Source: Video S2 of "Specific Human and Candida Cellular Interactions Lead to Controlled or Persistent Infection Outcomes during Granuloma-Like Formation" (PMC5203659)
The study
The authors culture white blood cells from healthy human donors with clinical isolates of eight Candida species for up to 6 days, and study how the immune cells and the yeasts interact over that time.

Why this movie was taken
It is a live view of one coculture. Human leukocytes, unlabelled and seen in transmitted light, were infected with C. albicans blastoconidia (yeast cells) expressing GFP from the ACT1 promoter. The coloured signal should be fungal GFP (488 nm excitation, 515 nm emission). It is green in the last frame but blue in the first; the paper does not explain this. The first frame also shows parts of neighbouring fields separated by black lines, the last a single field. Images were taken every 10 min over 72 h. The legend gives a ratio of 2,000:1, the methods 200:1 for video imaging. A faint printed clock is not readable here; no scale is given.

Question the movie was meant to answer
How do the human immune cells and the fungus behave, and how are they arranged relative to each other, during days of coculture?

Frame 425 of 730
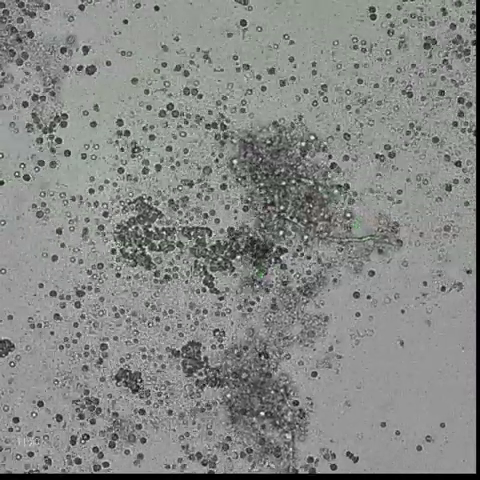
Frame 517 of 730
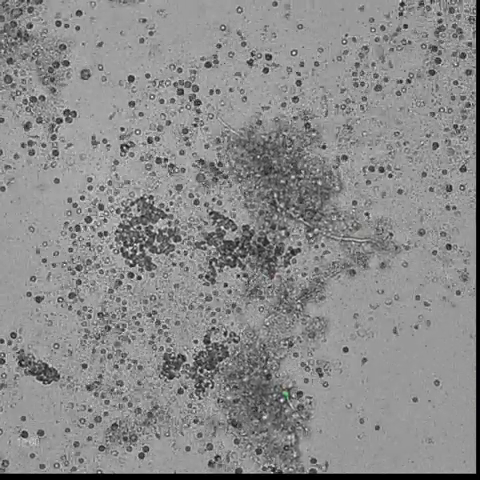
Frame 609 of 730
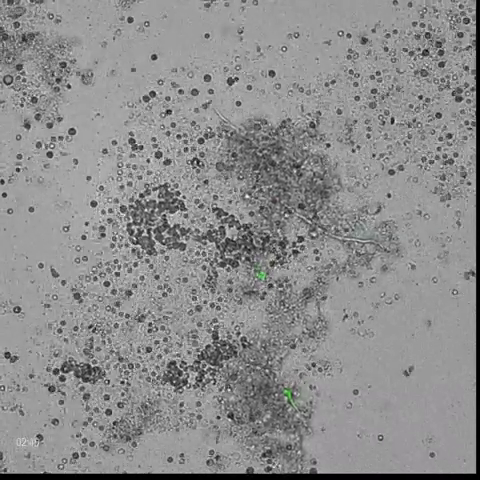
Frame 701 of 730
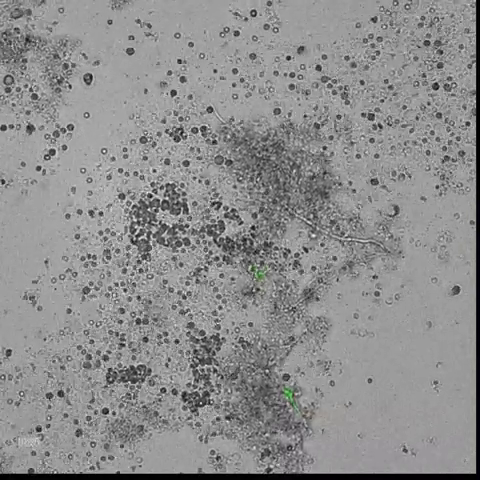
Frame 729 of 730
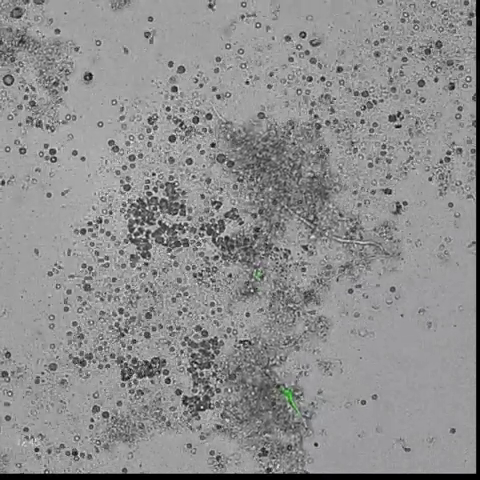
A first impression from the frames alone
Leukocytes over the fungus lose their outlines while neighbouring clumped leukocytes stay distinct. Seen: from about frame 339 on, the cell layers over the hyphae turn into fine granular or fibrous material, while the outer head keeps sharp single cells in the same frames. A whole-field focus change cannot explain this. Known: human neutrophils facing hyphae too long to engulf can die and release DNA traps, and aged neutrophils become apoptotic. Inference: leukocytes touching the fungus may die and leave a mat of remnants that still encloses it. If so, late containment would depend on dead material as much as on live cells. A mass that thickens or rises out of the focal plane remains possible.

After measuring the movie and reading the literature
Immune cells around fungus turn into still mat
In one movie, human immune cells packed on Candida hyphae slowly lost their round outlines over about thirty hours and became a pale, fine-grained layer that largely stopped moving, while three neighbouring clumps of immune cells kept distinct outlines; whether the packed cells had died was not tested.

The deciding test, a viability or DNA dye with z-stacks, cannot be run on this transmitted-light movie. What follows shows a change of state; death is inferred, from one field.

Human leukocytes pile onto Candida hyphae too long to engulf. What becomes of the pile over days? By the printed clock frames are 5 min apart, so frames 339-729 span 32 h. In 3 of 3 fungus-covered regions, cell-scale contrast falls (upper 8.96 to 6.79, basal 8.43 to 6.40, bridge 6.41 to 5.65) and fine grain gains relative weight; in 3 of 3 neighbouring clumps contrast holds or rises. The masses lighten. It is a slow slope. Defocus would move the grain ratio the other way.

The same three regions also still. Fine grain is uncorrelated after 5 h at frames 251-300 (0.06-0.10) and correlated at 0.50-0.63 by 640-668; free cells stay at 0.04. Clumps measured through their own outlines reach only 0.10-0.25 at 640-670. The mass outline shrinks 10-20%, so the cells did not simply disperse.

Several results cut against the first reader's account. A blob count scaled to local contrast is flat in the masses, so fewer detected cells means fainter cells, not a proven loss. An aggregate at upper left, with no fungus visible, also loses texture, though it does not still. In the final window two head clumps approach the masses in 3-h stillness. Thus neither texture loss nor slowing is exclusive to the fungus; their combination with multi-hour fixity is what distinguishes the three regions. One of two GFP spots enlarges (76 to 214 px); unmasking could contribute.

Breakdown in place is the best reading, about 50%. The main rival is living macrophages merging into an epithelioid sheet, as the day 6 stains suggest; extracellular matrix may add to it. Contact cannot be separated from cell type: short-lived phagocytes may simply be in the mass. NETs are not testable, and video Methods name PBMC.

The paper's Fig 1A and 2B show pale granular infiltrates without comment. It reports falling neutrophils, suggests natural death or NETs, and gives 75-95% viability after live gating. Nearest known work is PMC7184738: swarming neutrophils break down on Candida within hours and survivors escape. What is left as new is a slow version in a mixed culture with stilling measured. The second movie ends at 33.5 h, too early to test it.

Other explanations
1. Live macrophages spreading or fusing into an epithelioid sheet, about 25%. For: day 6 stains show activated, foamy and multinucleated cells round the fungus. Against: 1-px grain correlated about 0.6 over 5 h, but no known live macrophage sheet was available as a positive control for that test.
2. Cells leave and debris or extracellular matrix remains, about 13%. For: matrix seen by SEM on mature or filamented structures (PMC3387014). Against: outline barely shrinks; free-cell and carpet blob density does not clearly rise.
3. Thickening or focal shift, about 7%. Against: blur gives the opposite sign, the mass lightens, neighbours stay sharp. Scattering by a thick mass was not modelled.
4. Compression or display scaling, about 5%. Against: regions in the same frames diverge. Compression may inflate 10-min correlation, less so 5-h.
Cause, separate from fate: cell type or age may explain the difference (short-lived phagocytes in the mass, lymphocytes in the clumps). The upper-left aggregate favours this over fungal contact, unless fungus lies outside the field. No label identifies any cell.

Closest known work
PMC7184738 (opened), nearest: human neutrophil swarms on live C. albicans; synchronous NET release, loss of visible nuclei, surviving hyphae escape at about 11 h. Same: cells covering the fungus break down and fungus survives. Differs: purified neutrophils, yeast clusters, within 16 h, DNA dye. Left as new: a gradual change over about 30 h in a mixed culture, with stilling measured and neighbouring clumps as comparison.
PMC12256248 (opened): swarms on preformed hyphae; SYTOX slower and lower until 8 h or later; shorter.
PMC3387014 (opened): same group's PBMC model; 72-h time lapse, fusion, extracellular matrix, hyphal escape. No outline loss or stilling in passages read.
PMC10626426 (opened): candidalysin-driven NETs and NET-like structures entangling hyphae, within hours.
PMC5021349 (abstract only): biofilm matrix suppresses NETs.
PMC5203659 (source, opened).

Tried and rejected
Defocus (synthetic blur, opposite sign). Drift and splices. Sharp onset at 339. Fixed-threshold blob loss as a count of lost cells: rejected, flat with a contrast-scaled threshold. Texture loss as unique to fungus-covered cells: rejected, upper-left aggregate does it too. Stilling as unique: weakened, head clumps slow late. Basal before upper stilling (1-h cell-scale 0.34 v 0.14 at 251-300): one pair, not kept as a claim. General fungal regrowth: 1 of 2 GFP spots, and unmasking as the mass lightens is possible (first box in a check missed part of the strand). Replication: other movie too short. NETs: not testable.

